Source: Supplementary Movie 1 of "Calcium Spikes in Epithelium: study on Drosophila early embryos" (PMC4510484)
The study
The authors film calcium sensors in living Drosophila embryos from about the end of cellularization through gastrulation, describe calcium activity in the outer epithelium in space and time, and test how chemical and physical treatments affect it.

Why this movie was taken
It is a long recording of one embryo, made to relate early calcium activity to later development. The embryo carries the genetically encoded sensor GCaMP3 under the spaghetti squash (sqh) promoter (green, brighter when calcium rises). There is no second marker. Single panel; spinning-disc confocal, with the imaging plane generally 2–10 µm below the apical surface of the outer epithelial layer. The printed clock starts at 0 min and reads 30.37 h in the last frame, so its unit changes and should be read in each frame. The text gives 19 °C for these long recordings. There is no scale bar, and the embryo's orientation is not stated.

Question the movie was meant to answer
Does the calcium signal change in the early embryo, where and when, and what happens to the same embryo over the following hours?

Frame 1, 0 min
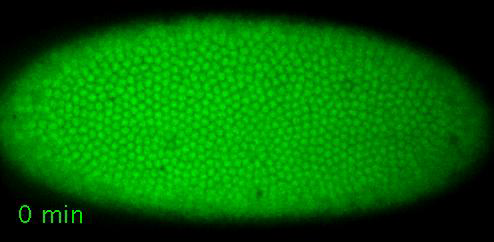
The Drosophila embryo at this stage is a single sheet of nuclei or young cells wrapped around a yolk core. From other work, thirteen rounds of nuclear division without cytokinesis place about 6,000 nuclei beneath the surface. During cycle 14, membrane furrows grow inward between them and build a columnar epithelium, and gastrulation then folds and extends this sheet. Cytosolic calcium is normally kept low by pumps into the ER and out of the cell; release from stores or entry through channels can raise it quickly and engage calmodulin, actomyosin and other targets. GCaMP3 binds calcium and brightens, so it can show whether single cells or groups fire, and the long recording asks whether such activity accompanies normal development.

The embryo is now an intact, unfolded blastoderm, probably in or near late cellularization: closely packed, fairly even units tile the surface, with no furrow or obvious dividing domains. Each unit has a brighter centre and a dimmer surround, probably reflecting how sensor is distributed between nucleus, cytoplasm and boundaries rather than separate calcium events. No cell stands out as strongly active, which suggests a quiet baseline. The broad dimming toward one end could come from curvature, focus or sensor level, so it does not establish a calcium gradient.

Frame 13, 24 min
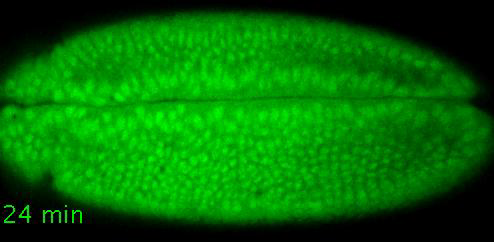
The embryo has started gastrulation, and its ventral sheet has folded inward within about 12 minutes. The surface was still smooth at 8 min. By 12 min it flattened along one flank, by 16 min that became a trough, and by 24 min the two sides met at a thin seam running nearly the full length, as expected for the ventral furrow internalizing mesoderm. At 16 min, the cells in the trough had lost their bright centres in this plane, which fits apical constriction pushing nuclei basally. In other work, Fog signalling through Rho and myosin II drives this.

Neighbouring cells are drawn toward the seam, and many beside it look stretched across it. The midline also moved from the flank into view, so the embryo probably rolled too.

One ectodermal cell away from the furrow gives the first clear flash: at 22 min it reaches nearly twice the brightness of its neighbours, and it is at baseline at 20 and 24 min. A brief calcium rise in a single cell fits best, because the cells around it do not change. The constricting furrow cells show no such flash; the modest differences beside the seam probably reflect cell shape or depth.

Paired notches near one end may be a starting cephalic furrow. That end runs out of the field, so their distance from the true tip cannot be judged.

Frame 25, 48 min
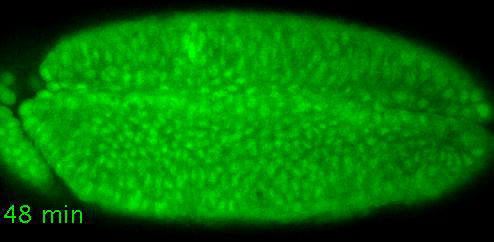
The embryo is sealing its ventral midline while a deep transverse fold cuts off one end. The paired notches lengthened from 28 min, and by 36 min they met as a cleft. A cephalic furrow is the best reading, making this end the head. Large, rounded cells bordering the cleft could be entering mitosis, since mitotic domains appear first on the head about 20 min after gastrulation begins (PMC12527948). Pole cells would instead make this the posterior, so orientation stays provisional, but trunk cells in the half away from the cleft begin to slide away from it after 40 min, as germband extension toward the tail would do.

The seam has faded along much of the trunk, staying clear only toward the opposite end, as ectoderm meets over the internalized mesoderm.

The ectoderm now shows clear local calcium rises. Two separate single-cell flashes appear at 38 min, one on each flank, and are gone by 40 min. At 46 min a compact group of roughly five to ten flank cells brightens to about 1.5 times its surroundings, from baseline at 44 min, while one cell on the other flank flashes alone. By 48 min the group is already fading, with only one or two cells still bright. Both lie away from the folds, and unchanged neighbours argue against a focus shift. The signal therefore comes in two forms, lone cells and a small patch.

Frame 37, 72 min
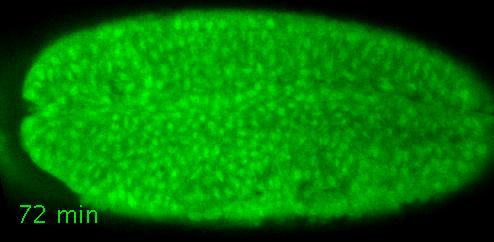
The ectoderm is producing brief calcium rises in lone cells and small groups, and they fade without visible damage. One or two cells of the flank group stay bright from 48 to 54 min; the same site then surges a second time at 56 min, again across roughly five to ten cells, shrinks to a few by 58 min and is back to baseline by 62 min. Three isolated cells flash at 50 min, on both sides of the midline. At 54 min a strip of cells on the trunk side of the cleft brightens, still visible at 56 min, and a lone cell flashes on the opposite flank; at 68 min a small spot appears for one frame near the tail. Another embryo filmed for this study also shows lone cells and occasional small groups lighting up, some for one frame and some for many minutes. Store release spreading through gap junctions could explain the groups, but neither source nor function is shown.

Meanwhile the trunk extends. From 48 to 72 min cells move away from the cleft by about one to three cell widths beside it and six to eight in the far half, while flank cells shift toward the midline. That stretching fits germband extension and supports the cleft end as the head, though rolling may add to the sideways shift.

From 56 to 60 min the flank opposite the repeatedly firing group becomes ragged, with dim patches by 72 min, perhaps cells rounding for mitosis. Only the lone flash at 54 min lies in that region, so no clear link to calcium is seen.

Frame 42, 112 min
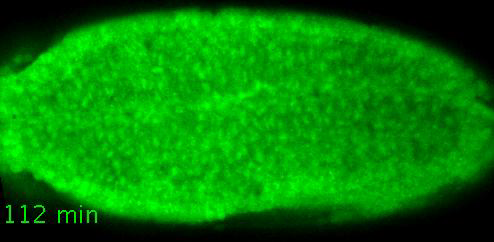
The ectoderm appears to be passing through its first divisions after cellularization while the embryo reopens its cleft. Raggedness and dim gaps spread from one flank to the other by 88 min, and rounded cells line both margins through 96 min. By 104 min most of the outline is smooth again, apart from a long shallow hollow on one flank, and by 112 min the surface pattern is slightly finer, with about 15% more bright units in the same area than at 72 min. That sequence fits patches of cells rounding, dividing into smaller daughters and re-forming the sheet, but the gain is far short of a doubling and no single division can be followed, so mitosis remains a likely reading and not a shown one.

From 80 min tissue fills the notched end, and by 112 min it runs continuously through a narrow neck. In other embryos the cephalic furrow unfolds and leaves no trace (PMC12527948), so this fits a head end, but rolling could contribute.

No compact group of cells flares as at 46 and 56 min, but with frames now 8 minutes apart, short rises could be missed. A bright streak at the midline, faint at 104 min and clearer at 112 min, may be midline cells raising calcium, or just their shape or depth.

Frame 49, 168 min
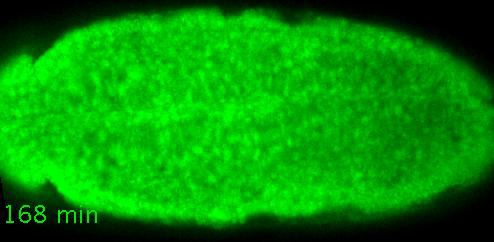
The embryo is settling into an extended germband, while its ectoderm is briefly reshaped at the flanks. The connection to the provisional head widens, and by 168 min broad lobes flank it with only paired notches left, which supports continued unfolding of the cephalic furrow.

One flank becomes scalloped by 136 min and the other is notched by 152 min; both are shallower by 168 min. Another patchy round of mitotic rounding is plausible, since ectodermal cells divide again after germband extension begins in other embryos, but local folding or cells leaving the plane could look similar. Neuroblasts may be starting to delaminate at this stage, though none can be identified here.

The midline signal has become a longer, broader band rather than flashing and fading. That favours midline cell shape, depth or sensor content over a brief calcium rise. The slight overall brightening could likewise be sensor accumulation. No compact group of cells flares, but brief rises could fall between frames.

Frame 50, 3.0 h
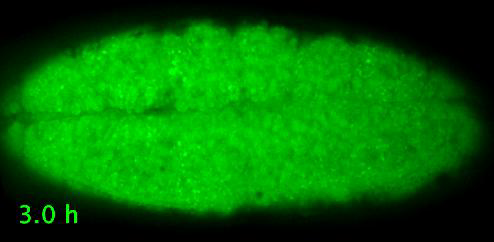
The embryo now shows a clear ventral midline groove in its ectoderm, which fits an extended germband whose neurogenic ectoderm lies on either side of the midline. Where a bright band lay at 168 min, a narrow dark cleft now runs from the provisional head end, gapes about a third of the way along, and fades toward the other end. In other embryos, a shallow neural groove forms here as midline cells sit deeper and neuroblasts delaminate beside them, though no neuroblast can be identified. Loss of the band further weakens a midline calcium rise.

Part of this abrupt change may be a shallower focal plane, since the outline is smaller, overall brightness has dropped and the head lobes have shrunk to dim remnants. Their loss therefore does not show the head retracting.

One flank is scalloped again, by further mitotic rounding or perhaps early segmental grooves. Scattered bright specks appear across the ectoderm; they could be brief calcium rises in tiny cells or sensor-rich particles, but one frame cannot distinguish them, and no cell group flares.

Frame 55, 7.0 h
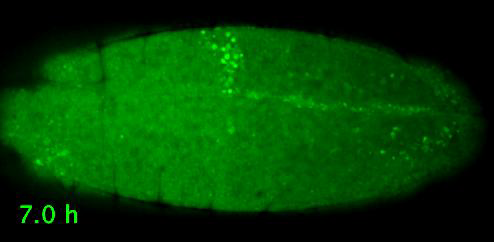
The trunk ectoderm has become segmented and is now sliding toward the provisional head. By 4.6 h regularly spaced notches had cut one flank, and they persisted, so they are probably segmental grooves or tracheal pits rather than mitotic rounding. They drift headward from 5.4 h, farther toward the tail. In other embryos, germband retraction brings tissue around the posterior pole and forward along the ventral side, so this fits its onset. Grooves near the head now mark off lobes, probably gnathal segments.

A one-sided cluster of rounded, bright cells or bodies beside the midline appears by 5.4 h, brightens by 6.2 h and forms a transverse band by 7.0 h. It shifts about as the grooves do, suggesting tissue carries it, though cell identities are lost between frames. Sustained calcium elevation, dying cells or sensor-filled macrophages are possible; it does not resemble the brief 56 min flare.

The midline groove has closed, and its posterior half carries a bright line, perhaps from compacted midline cells or raised calcium. General dimming may be bleaching.

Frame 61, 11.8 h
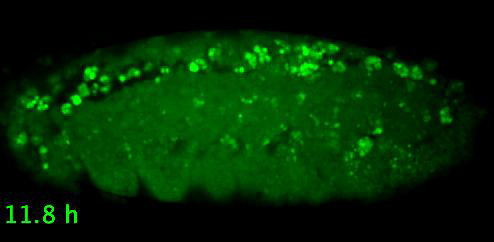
The embryo is advancing through germband retraction while rounded cells, probably macrophages loaded with dead-cell debris, gather along its ventral midline. At 7.8 h, sharp segmental grooves cut both flanks, and the transverse bright band drifts farther headward before dispersing by 10.2 h, which fits continued retraction.

Large, multi-lobed bodies appear first near the tail at 7.8 h and extend along the midline by 9.4 h. Others then appear in dark spaces at the head, and by 11.8 h they form a broken line along nearly the whole trunk. In other embryos, macrophages enter from both ends, meet along the ventral nerve cord and engulf apoptotic cells, whose debris would explain the lobes. Individual paths cannot be followed, and a deeper plane could also expose them.

The finer specks in posterior segments persist for hours, favouring debris over calcium flashes, though dying cells may hold high calcium. The midline has moved toward one flank, so the embryo has probably rolled, which may also explain the loss of grooves on that side.

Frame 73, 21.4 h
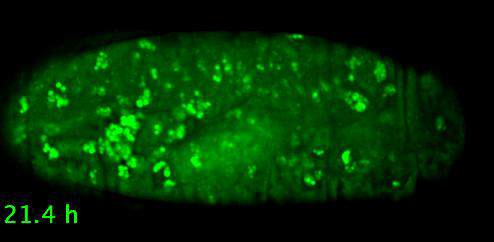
The embryo has begun to move, and its macrophages are probably spreading from the ventral midline across the trunk. At 12.6–13.4 h lobed cells still line the midline, while a second group occupies dark spaces along the flank; by 15.0 h others dot the segments. In other embryos, macrophages leave the midline row for the nerve cord's edges (PMC2830251) and then disperse. The midline row is gone by 16.6 h, but this was abrupt, so rolling or refocusing probably contributes. Some lobed cells then stay nearly in place for hours, suggesting retained cargo or sensor rather than brief calcium rises.

At 20.6 h macrophages over most of the body are drawn into parallel streaks along the head–tail axis, while they are sharp at 19.8 and 21.4 h. The animal therefore shifted during the exposure, probably through early muscle twitches: in other embryos, sporadic contractions come long before coordinated waves (PMC10713690). Muscle calcium itself is not resolved.

A compact cluster behind the head is absent at 18.2 h, appears by 19.8 h and brightens by 21.4 h. Macrophages gathering around dying cells would fit, though deeper tissue coming into view could too. The trunk epidermis gains narrow transverse folds toward the tail from 16.6 h, consistent with later segmental shaping. The mid-trunk glow persists and elongates, perhaps from gut or muscle.

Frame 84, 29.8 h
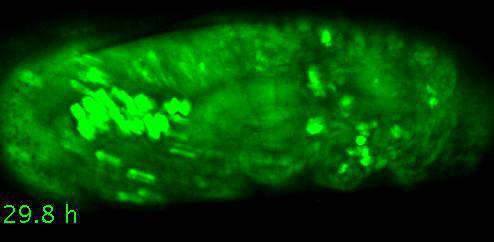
The embryo has probably become a moving, late-stage animal whose muscles stir macrophages through the body cavity. The cluster behind the head loosens by 24.6 h, and at 25.0 h a dense arc of round cells lies over the mid-trunk. A compact group near the head at 25.0–25.8 h is gone at 26.6 h, and two cells occupy the space at 28.2 h, while several cells elsewhere hold position from 25.8 to 28.2 h. That suggests loose cells carried by haemolymph beside attached ones. By 29.0 h the body has changed posture, pulling partly away from the head end on one side, with far fewer bright cells in this plane.

The streaked picture under the 29.8 h clock, with a large mass of cells at the head end, is used twice in this film, so its true time is uncertain. It shows fast local movement during an exposure but cannot date it. Muscle calcium must rise in such contractions, but this movie does not resolve it.

The mid-trunk glow splits into two lobes by 24.6 h, strengthening the midgut reading, though yolk autofluorescence may contribute. Thin dark branching lines over it, clear from 22.2–23.0 h, are probably tracheae. The abrupt overall brightening between 24.6 and 25.0 h affects the whole animal at once and could be focus or settings, so it is not evidence of a calcium rise.

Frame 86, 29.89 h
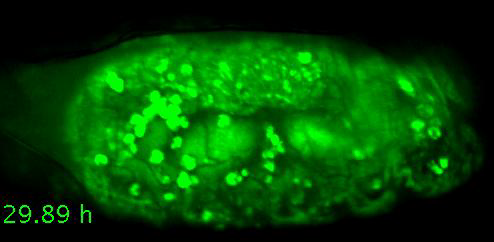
The animal is now contracting and changing posture vigorously inside its egg case, as a near-hatching larva does. Within about 4 minutes, its body shows transverse segmental folds at 29.83 h, then pulls back from the provisional head end by 29.89 h, leaving a dim, evenly glowing and probably fluid-filled space inside the envelope. In other embryos, muscle activity passes from isolated twitches to complete peristaltic waves and vigorous head movements that rupture the vitelline membrane (PMC10713690). Here each frame catches a different posture, so wave direction cannot be read.

At 29.83 h probable macrophages lie as separate round cells in chains near the head. By 29.89 h they drape around internal organs and scatter along the trunk, so haemolymph movement and rolling probably redistribute them. They stay bright wherever they lie, favouring retained sensor or cargo over calcium flashes.

Glowing lobes with dark gaps between them are probably constricted midgut chambers; the speckled flank tissue may be fat body. Muscle calcium remains unresolved.

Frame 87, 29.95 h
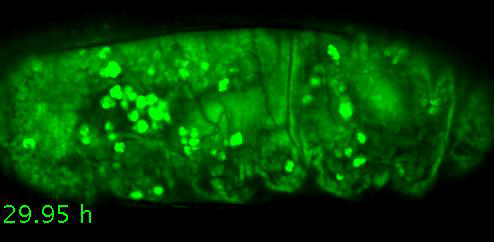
The animal has pushed its body back into the space at the provisional head end, so the withdrawal at 29.89 h was a reversible posture and not lasting shrinkage. Within about 4 minutes granular tissue again fills that end of the egg case. Contracting body-wall muscles probably squeeze the haemolymph and so lengthen relaxed regions, since a soft larva uses its fluid as a skeleton. Deep, paired transverse creases now cross mid-trunk and meet notches along one flank, which fits segments buckling as they shorten; rolling could also have brought this surface into view.

The probable macrophages near the head, packed into a chain before, now lie as separate round cells in a dark cavity, supporting the idea that many are loose in haemolymph. One near the head tip has a dim centre, perhaps a vacuole or nucleus lacking sensor. The midgut lobes have also changed position and shape. All these cells stay bright throughout, so no calcium rise can be tied to the movement.

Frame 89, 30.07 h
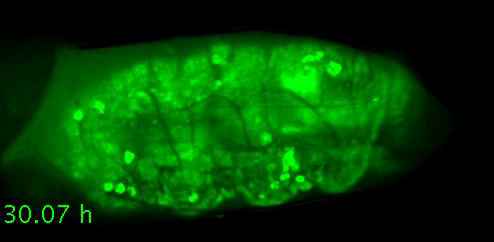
The animal again pulls its body in from the head end, probably one of the repeated shortenings that precede hatching. By 30.07 h it has left that end and become blunter at the tail, repeating the retreat of 29.89 h after the return at 29.95 h.

The picture at 30.01 h adds one moment of fast regional movement: probable macrophages in the head half smear into parallel streaks while those toward the tail stay compact. It is identical to the one printed at 29.8 h, so it counts once. Its tail half matches 29.95 h better than 29.0 or 29.83 h, so it probably belongs here.

The even glow in the vacated head-end space, faint at 29.89 h, is now nearly twice as bright and ends at a concave edge. It may be perivitelline fluid gaining sensor and meeting a dark gap or another medium, or partly out-of-focus light; a breach of the vitelline membrane is possible but not shown.

The large head-end group of macrophages is no longer in view, leaving scattered cells and clusters along one flank, which fits flow and rolling. Sharp dark lines curving across the trunk are probably tracheae, perhaps gas-filled, though some may be folds. A bright patch toward the tail could be midgut contents; its calcium is unresolved.

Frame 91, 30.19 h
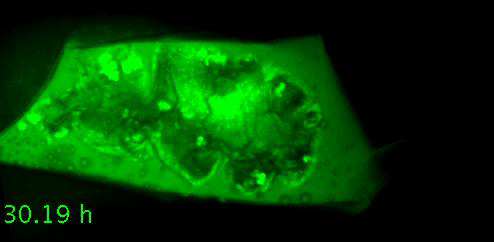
The animal has shortened and drawn away from the tail end as well, while a fluorescent fluid now surrounds it; the egg envelope has probably opened or collapsed during attempted hatching. By 30.13 h the fluid fills a large space behind the tail, ending in a ragged margin; by 30.19 h it has brightened, holds small round droplets or bubbles, and ends in a straighter edge with a torn-looking spike. This weakens my earlier suggestion of out-of-focus light. A meniscus between leaked fluid and the mounting medium fits, though no tear is seen directly.

Haemolymph or gut contents carrying sensor could supply the glow, and GCaMP3 in calcium-rich extracellular fluid would be bright without any cell firing. Injury is therefore possible, but segmental folds persist along one flank.

Probable macrophages gather in grape-like clumps at 30.13 h and lie elsewhere by 30.19 h, so the contents are still being shifted. The bright mid-body patch may be midgut.

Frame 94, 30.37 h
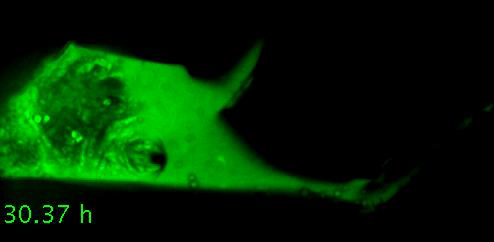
The animal is probably hatching, crawling toward the provisional head end and out of view while its fluid and torn-looking wrappings trail behind. By 30.25 h its body has left much of the tail half. A dark opening ringed by radiating folds then moves headward, mostly between 30.31 and 30.37 h, with nearby round cells shifting the same way. Body-wall muscles probably drive this by shortening segments in turn, though no wave is resolved.

Fluid draws into spikes and a long tail, with scraps left beyond, which fits a breached, collapsing vitelline membrane. Continued coordinated movement makes fatal injury less likely, but leakage remains possible. The opening could be the anal or spiracular end; if it is the mouth, my head–tail assignment is reversed.

The fluid brightens, but that reports pooled sensor or extracellular calcium rather than cell firing. The brief ectodermal rises of the first hour were therefore compatible with development to an active larva, though their function remains untested here.

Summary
The embryo turns an epithelial sheet into a larva through folding, division, segmentation and cell migration, while GCaMP3 reports calcium together with sensor amount. At 0 min the blastoderm is smooth and quiet. The ventral furrow forms by 12–24 min, and a probable cephalic furrow deepens by 36–48 min. Lone ectodermal cells flash from 22 min. A flank group of roughly five to ten cells brightens at 46 min and again at 56 min, and is at baseline by 62 min, while the tissue keeps its continuity. From 40 to 72 min the trunk extends away from the head. The ectoderm then roughens and re-forms with a slightly finer pattern by 112 min, probably through mitosis. Segmental notches appear by 4.6 h and drift headward from 5.4 h, fitting germband retraction. Probable macrophages line the midline by 11.8 h and later disperse. The body first visibly moves at 20.6 h. At 29.83–29.95 h a larva is contracting, its muscles shifting these cells and the gut. Between 30.13 and 30.37 h fluorescent fluid spreads around it, and it moves out of view, probably hatching.

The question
Partly. The sensor signal does change locally, between 22 and 68 min: lone cells flash at 22, 38, 46, 50 and 54 min on both flanks and near the midline; one flank site fires as a group at 46 and 56 min; a strip beside the cleft brightens at 54–56 min; and a small spot appears near the tail at 68 min. Most are seen in one frame only, so they last less than about 4 minutes. Unchanged neighbours make calcium rises the best reading, but without a second marker or ratio they are not proven. Sampling every 2 minutes, and every 8 minutes after 72 min, can miss or merge events, so rate, spread and the apparent end of activity remain uncertain. The later fate is clearer: the same embryo segments and becomes an actively moving larva by 29.83–30.37 h. The early activity is therefore compatible with development; necessity is untested.

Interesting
First, the same flank site fires as a group twice, 10 minutes apart, with one or two cells bright in between. Those cells might act as a source that recruits neighbours (low confidence). The flank that turns ragged from 56–60 min is the opposite one, so this movie gives little support for calcium preparing cells for mitosis. Imaging every few seconds with membrane and histone markers, plus IP3-receptor or gap-junction inhibition, would test both ideas.

Second, probable macrophages stay bright from about 7.8 h, even when carried about at 29.83–29.95 h. Retained sensor or engulfed debris seems likelier than sustained calcium (moderate confidence). A macrophage marker, a ratiometric sensor and mutants blocking apoptosis or engulfment would separate these.

Third, fluid around the animal glows faintly at 29.89 h, more at 30.07 h, and three to four times as brightly by 30.37 h. Sensor may have escaped in haemolymph or gut contents and bound extracellular calcium, through normal hatching or injury (low confidence about source). Calcium chelation, a calcium-insensitive fluorescent protein expressed by tissue, and checking larval survival would help.

